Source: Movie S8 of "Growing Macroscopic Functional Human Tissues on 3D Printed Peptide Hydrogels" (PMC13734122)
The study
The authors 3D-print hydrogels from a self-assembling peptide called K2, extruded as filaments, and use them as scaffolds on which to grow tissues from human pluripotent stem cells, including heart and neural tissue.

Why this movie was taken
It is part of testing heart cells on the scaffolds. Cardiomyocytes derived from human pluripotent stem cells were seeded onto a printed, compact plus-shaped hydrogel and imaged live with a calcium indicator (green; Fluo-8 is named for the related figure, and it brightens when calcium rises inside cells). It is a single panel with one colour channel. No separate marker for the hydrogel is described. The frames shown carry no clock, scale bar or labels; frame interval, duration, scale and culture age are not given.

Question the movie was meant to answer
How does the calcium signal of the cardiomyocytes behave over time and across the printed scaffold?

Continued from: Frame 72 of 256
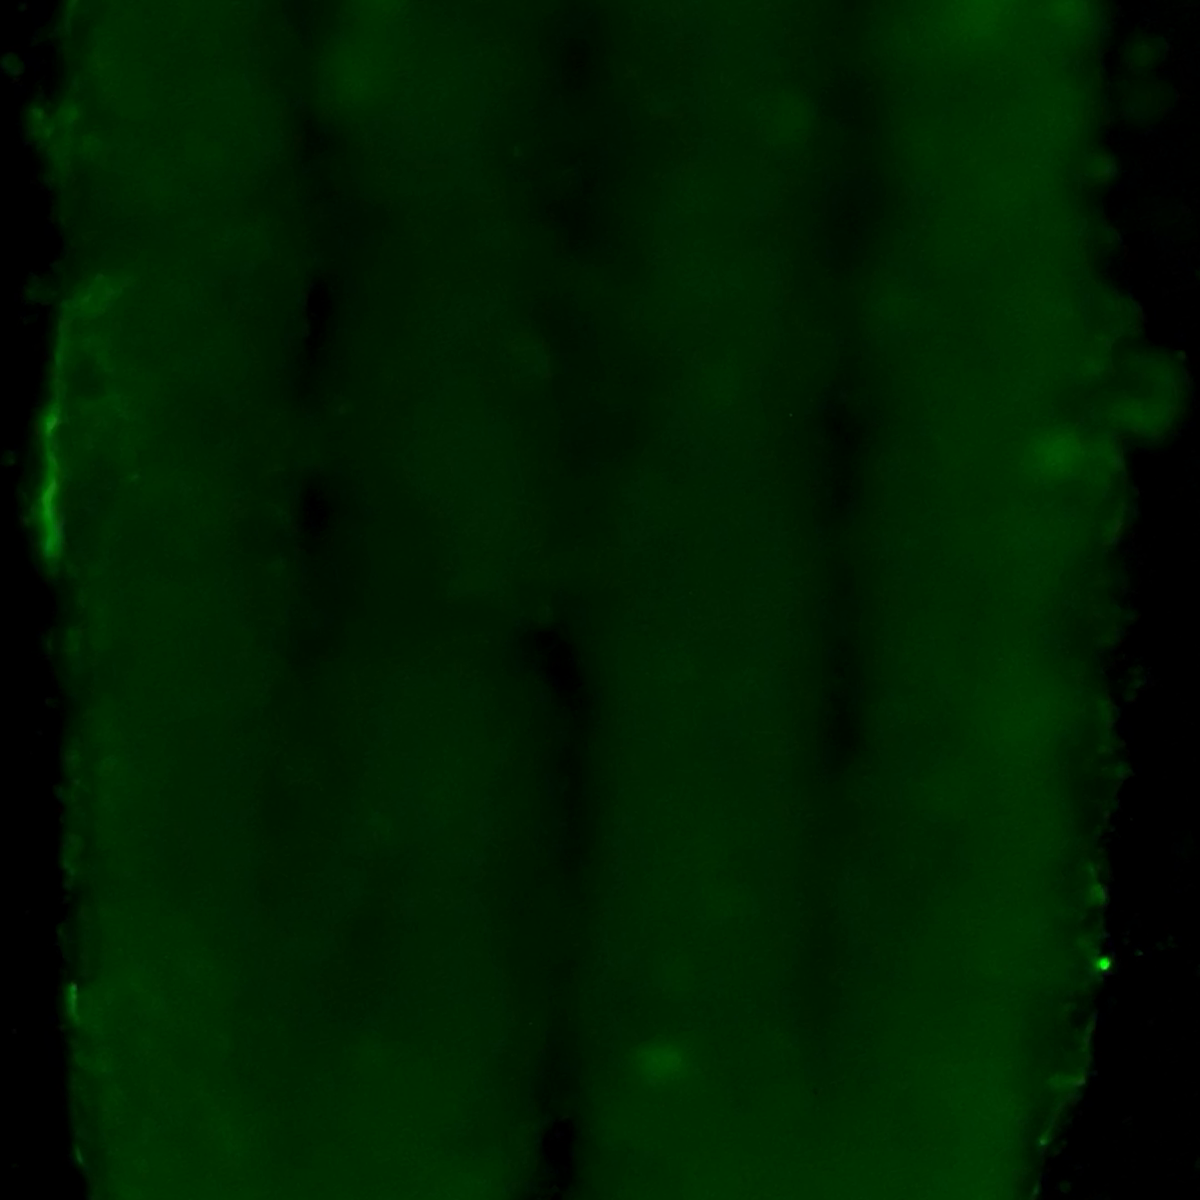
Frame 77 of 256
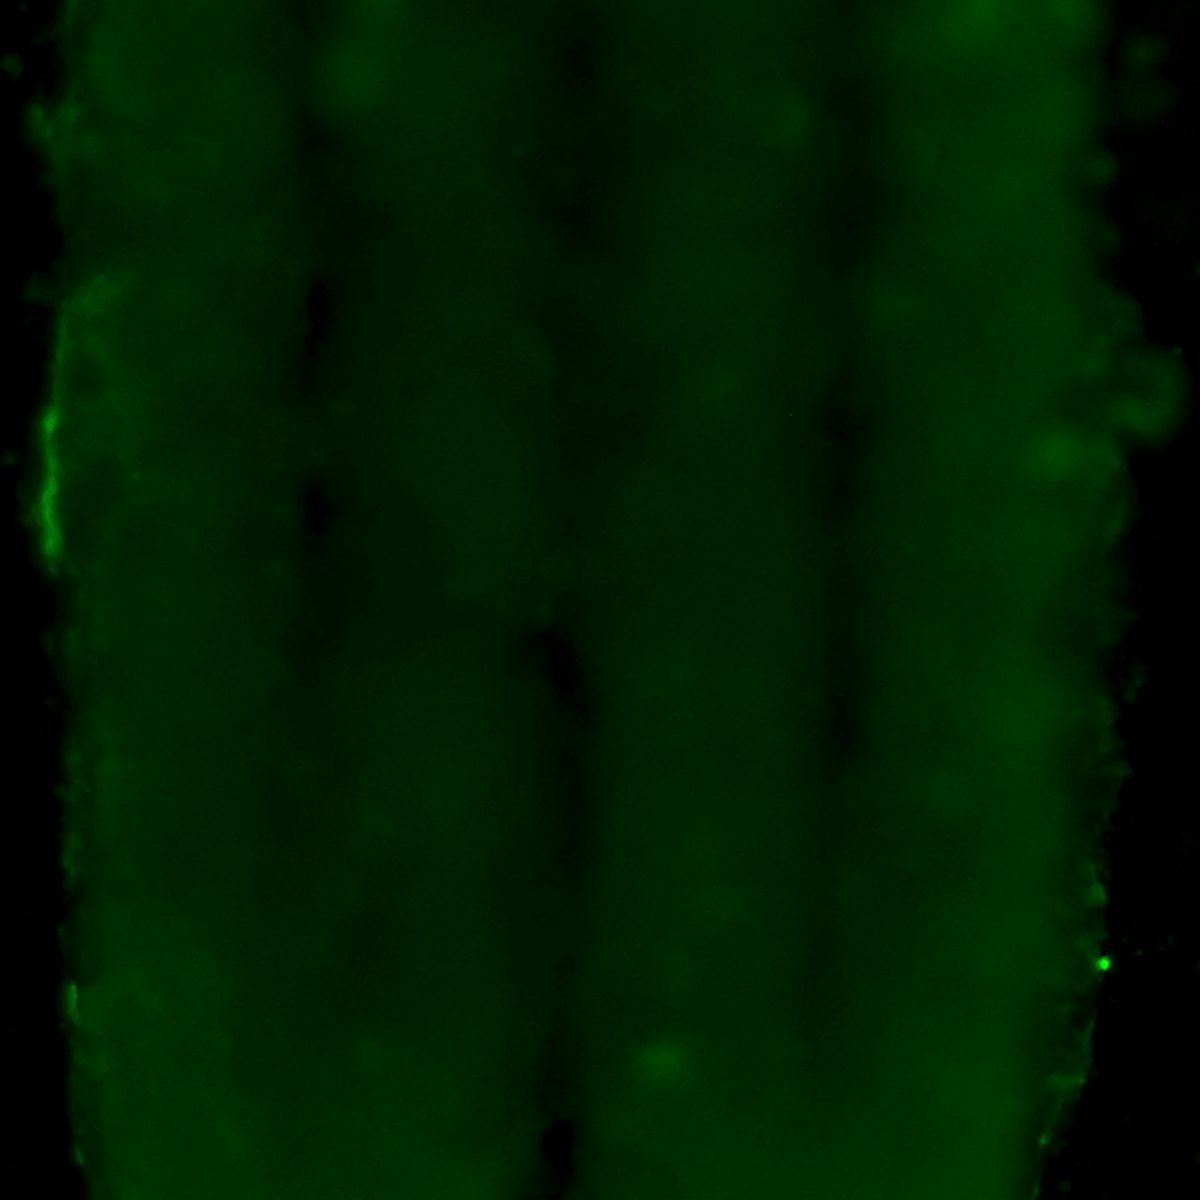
The first strip is holding its second calcium rise near the peak rather than clearing it at once. Its edge cells and the adjoining sheet are as bright at frame 77 as at 72, much as the strip stayed high for over ten frames after the first rise, so a prolonged transient seems to be a property of this patch. Influx and sarcoplasmic reticulum release are probably still nearly balancing removal by SERCA and the sodium-calcium exchanger; slow transients with low SERCA are typical of immature stem-cell-derived cardiomyocytes [PMC4055054].

The rest of the print has not answered. The filaments, the opposite margin and the clump remain at rest, and neither margin nor any seam moves, although the strip has been active for about ten frames. A local calcium rise without visible deformation suggests that this patch is small or pulls weakly.

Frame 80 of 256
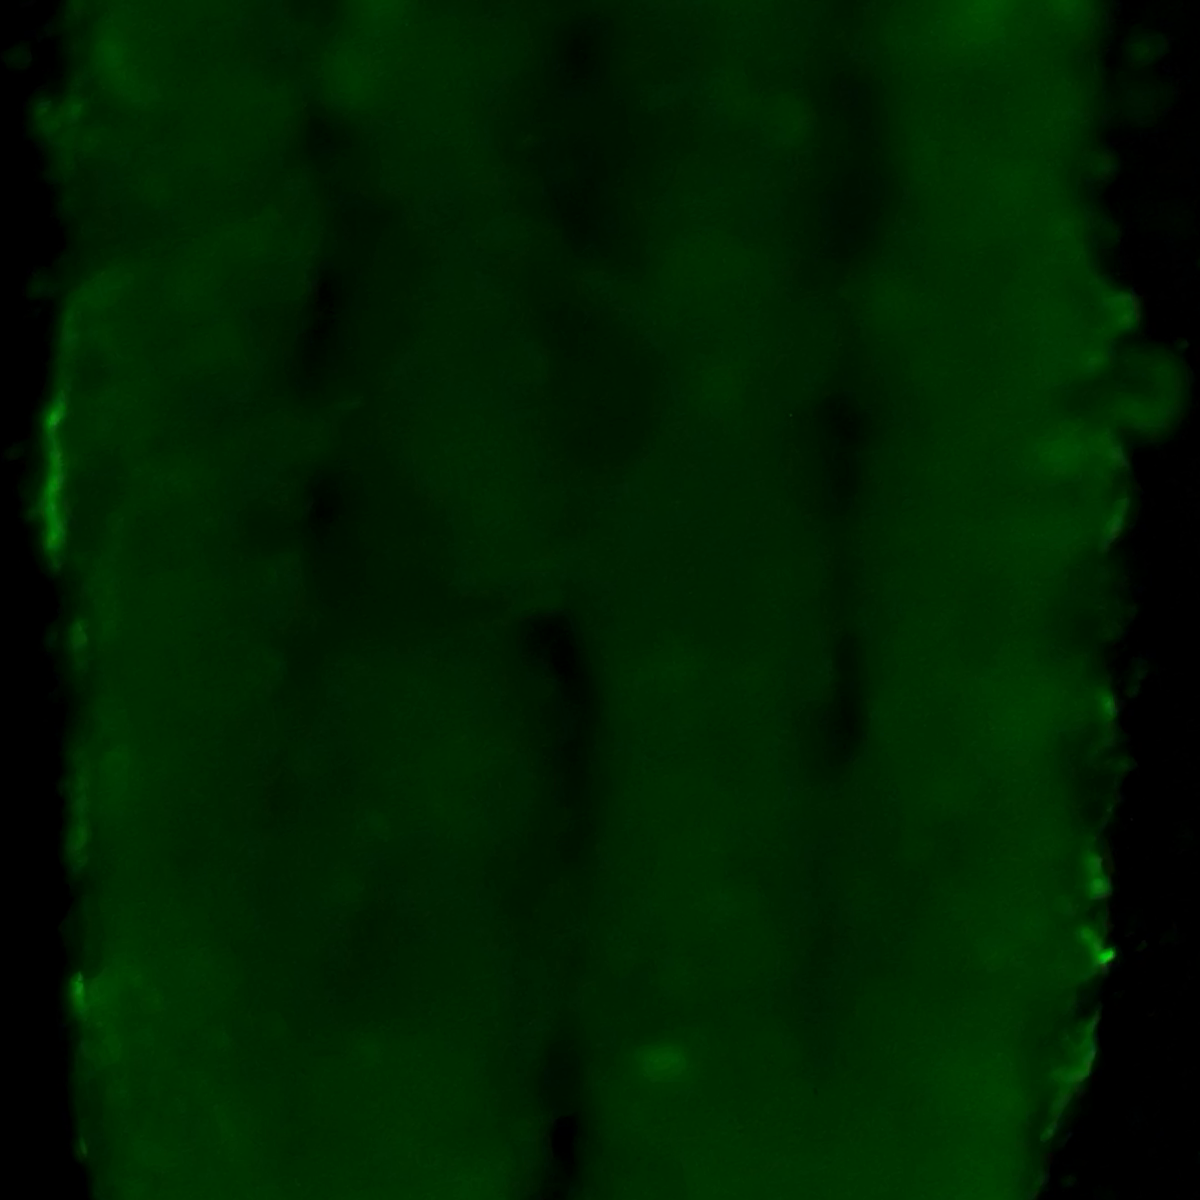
The print-wide network fires its second beat. Between frames 77 and 80 all four filaments gain 8 to 10% together, along with the clusters on the opposite margin and small groups on the strip's own margin, too close together to show which led. The inner filaments rise as early as the margins, so the active tissue is not confined to the outer edges, though its cells there are out of focus.

This beat follows the strip's upstroke by about 12 frames, against about seven in the first beat. With pictures several frames apart the difference is close to the limit of timing. Slow conduction out of the strip would give such a lag, but so would two pacemakers of similar rate.

Movement starts only now. The strip's edge, the neighbouring seam and the lower opposite margin all begin to shift the same way, after the strip had been at high calcium for about ten frames with nothing moving. The pull therefore probably comes from the print-wide beat, with contraction behind calcium as before.

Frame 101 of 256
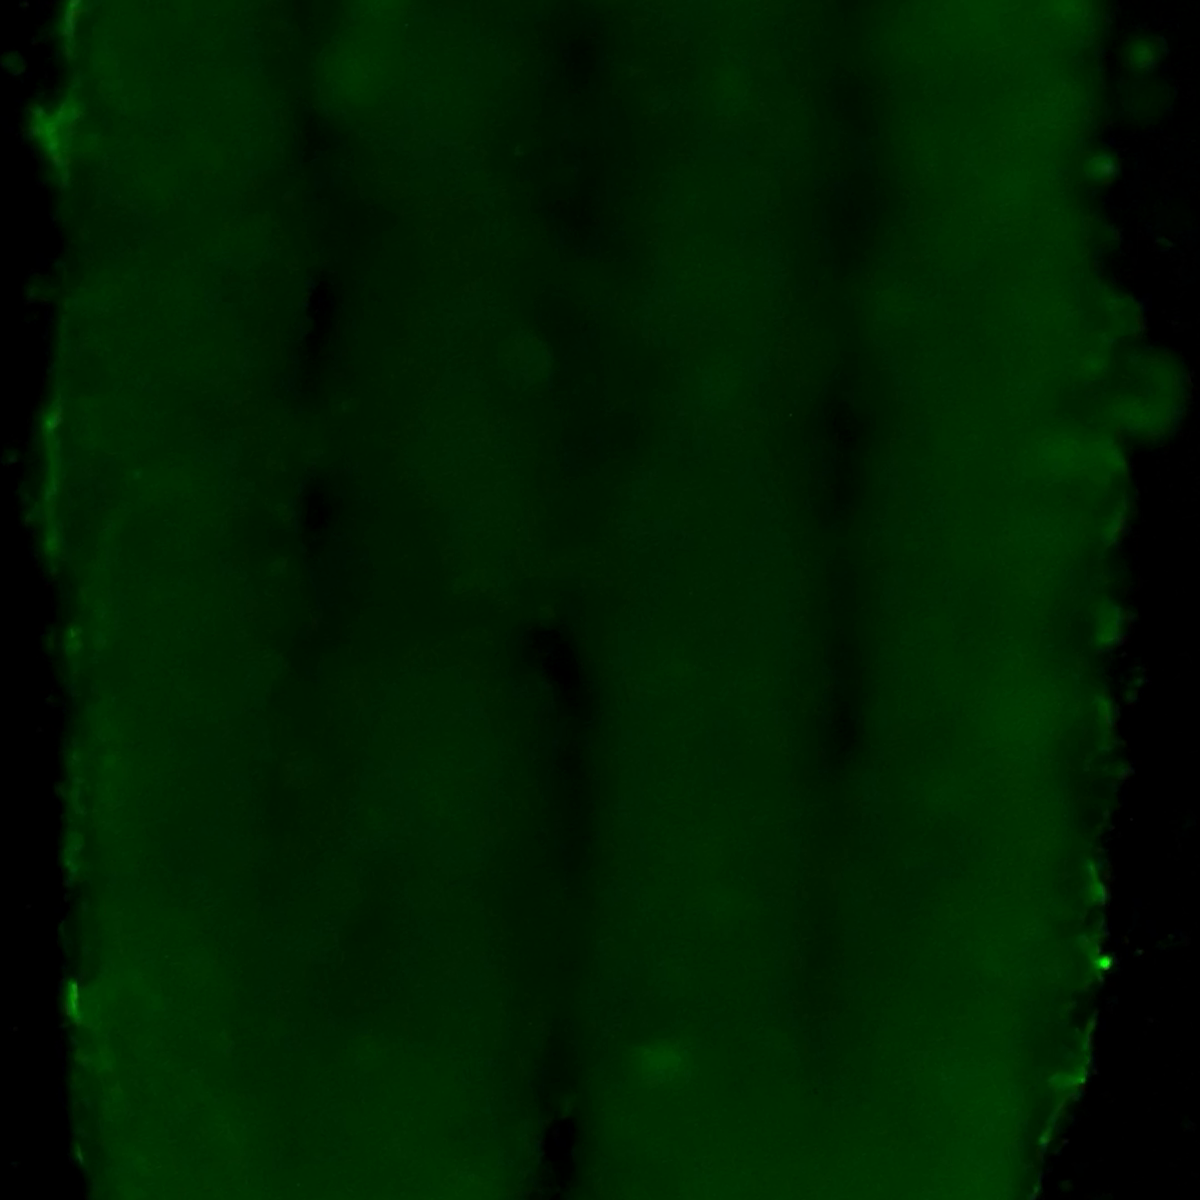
The second print-wide beat peaks and dies away. The filaments reach their calcium peak by about frame 85 and the opposite margin by 88, and both are close to rest by 101, as reuptake and extrusion overtake release. The strip, which rose earlier, held through about frame 87 and fell over the same period. The clump further along its margin fires only by frame 93, about 11 frames after the print-wide rise, so the order strip, print, clump is the same as in the first beat. A round cell on the opposite margin brightens by frame 101, some 55 frames after its previous rise, which suggests it keeps its own time.

Movement follows the print-wide calcium. The strip's edge shifted by a little over 1% of the print's width and the neighbouring seam by nearly 2%, both greatest at frames 85 to 88, then returned almost fully by 101; the opposite margin moved and returned with them. A repeated shift with full recovery makes contraction and elastic recoil much likelier than focus change. One compact spot on the opposite margin stays bright throughout, perhaps a calcium-overloaded or damaged cell.

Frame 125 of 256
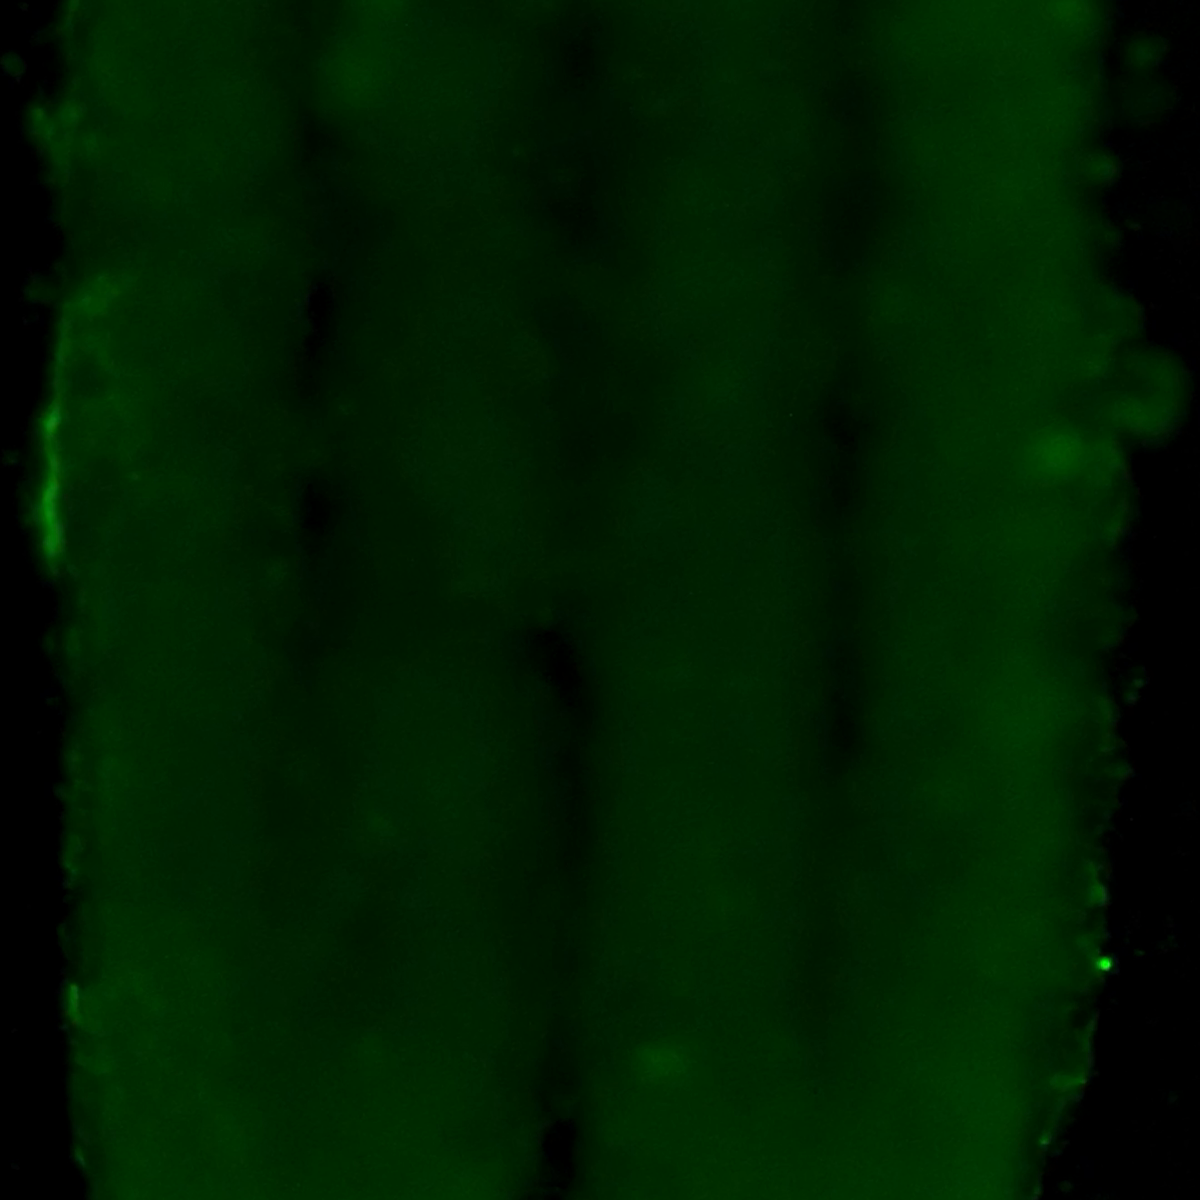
The first strip has fired a third time, and its pacing looks regular. Its calcium stayed low through about frame 113, edged up and then rose steeply by 120, some 49 frames after the second rise, which itself came about 50 frames after the first. Two near-equal intervals favour automatic pacemaking, probably inward pacemaker current and spontaneous calcium release bringing cells in or near the patch back to threshold. The same edge and adjoining sheet brighten around darker gaps, so one stable set of coupled cells is probably recruited each time.

The rest of the print again stays silent and still: the filaments and opposite margin remain at rest and no edge or seam moves. The clump cleared its calcium before the new beat. The patch just inside the opposite margin, which is the branched cell now out of focus, brightened by frame 109, before the strip, and remains high. It also rose near frame 8, when it was in focus, so it is probably an independent rhythmic cell rather than one held at permanently high calcium.

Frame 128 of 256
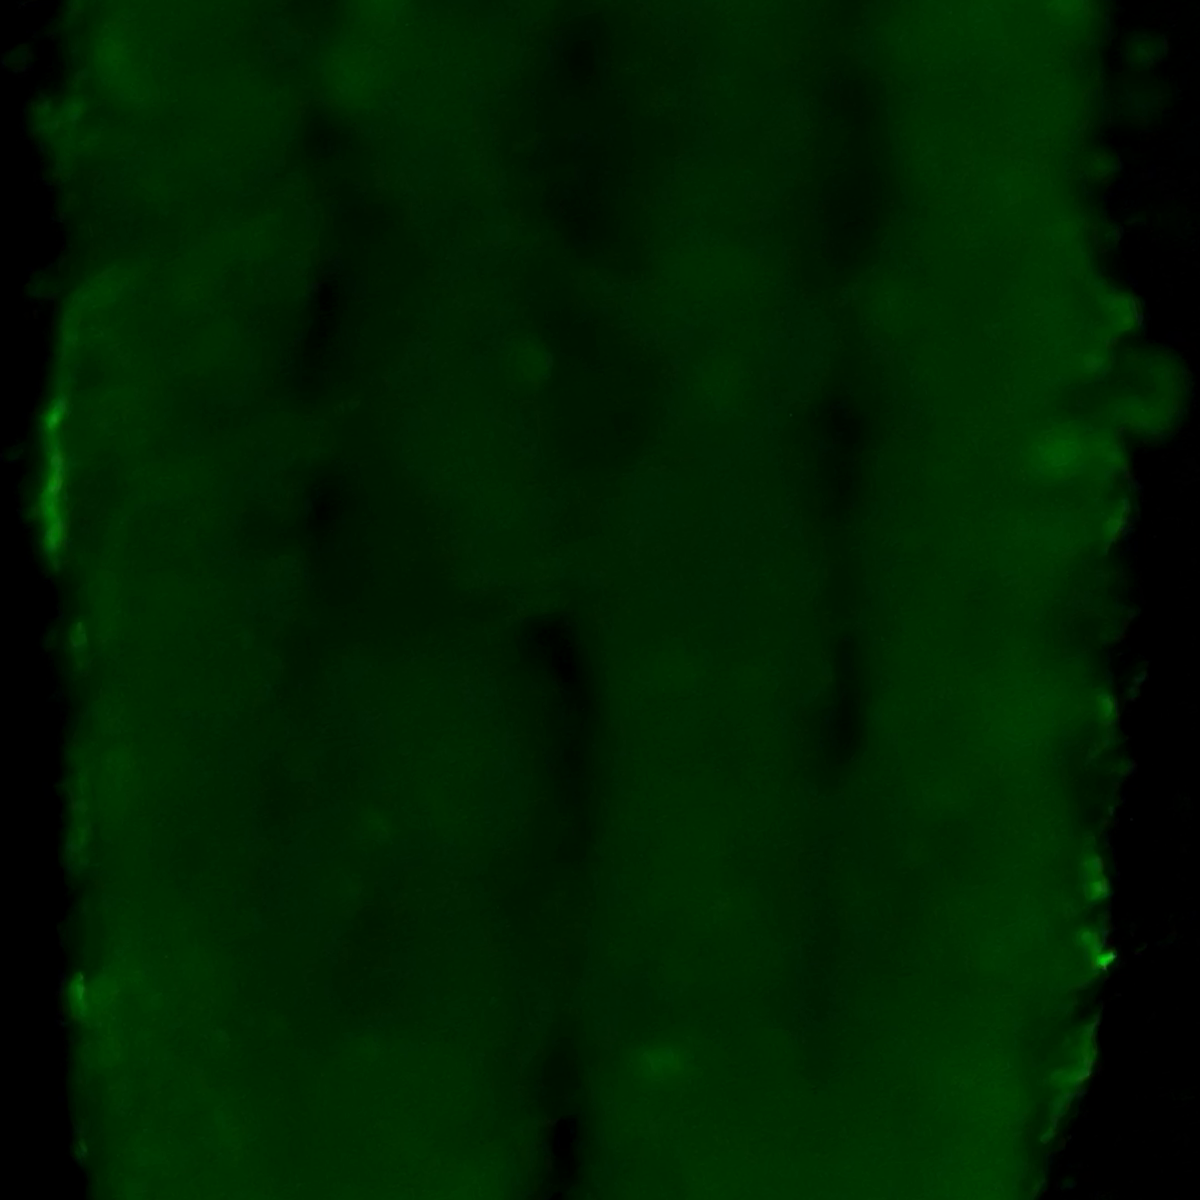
The print-wide network fires its third beat. Between frames 125 and 128 all four filaments brighten by 8 to 9% together with clusters along the opposite margin and small groups along the strip's own margin. The lag behind the strip is about 11 frames, against seven and 12 before. A lag that stays this short over three beats fits weak coupling, perhaps slow conduction from the strip, but also two pacemakers of similar rate. Mechanical pull is another possible link: human cardiac spheroids touching only a shared movable surface can beat together [PMC8313529]. No wave is seen crossing the seams, because the filaments all rise within one renewal of the picture.

The strip's edge, the neighbouring seam and the opposite margin begin to shift the same way just as the print-wide calcium rises, though the strip has been high since about frame 120. That again ties the movement to the wider beat. A round cell on an inner filament also brightens, possibly the isolated one that rose with the first print-wide beat, through calcium or a small focus shift.

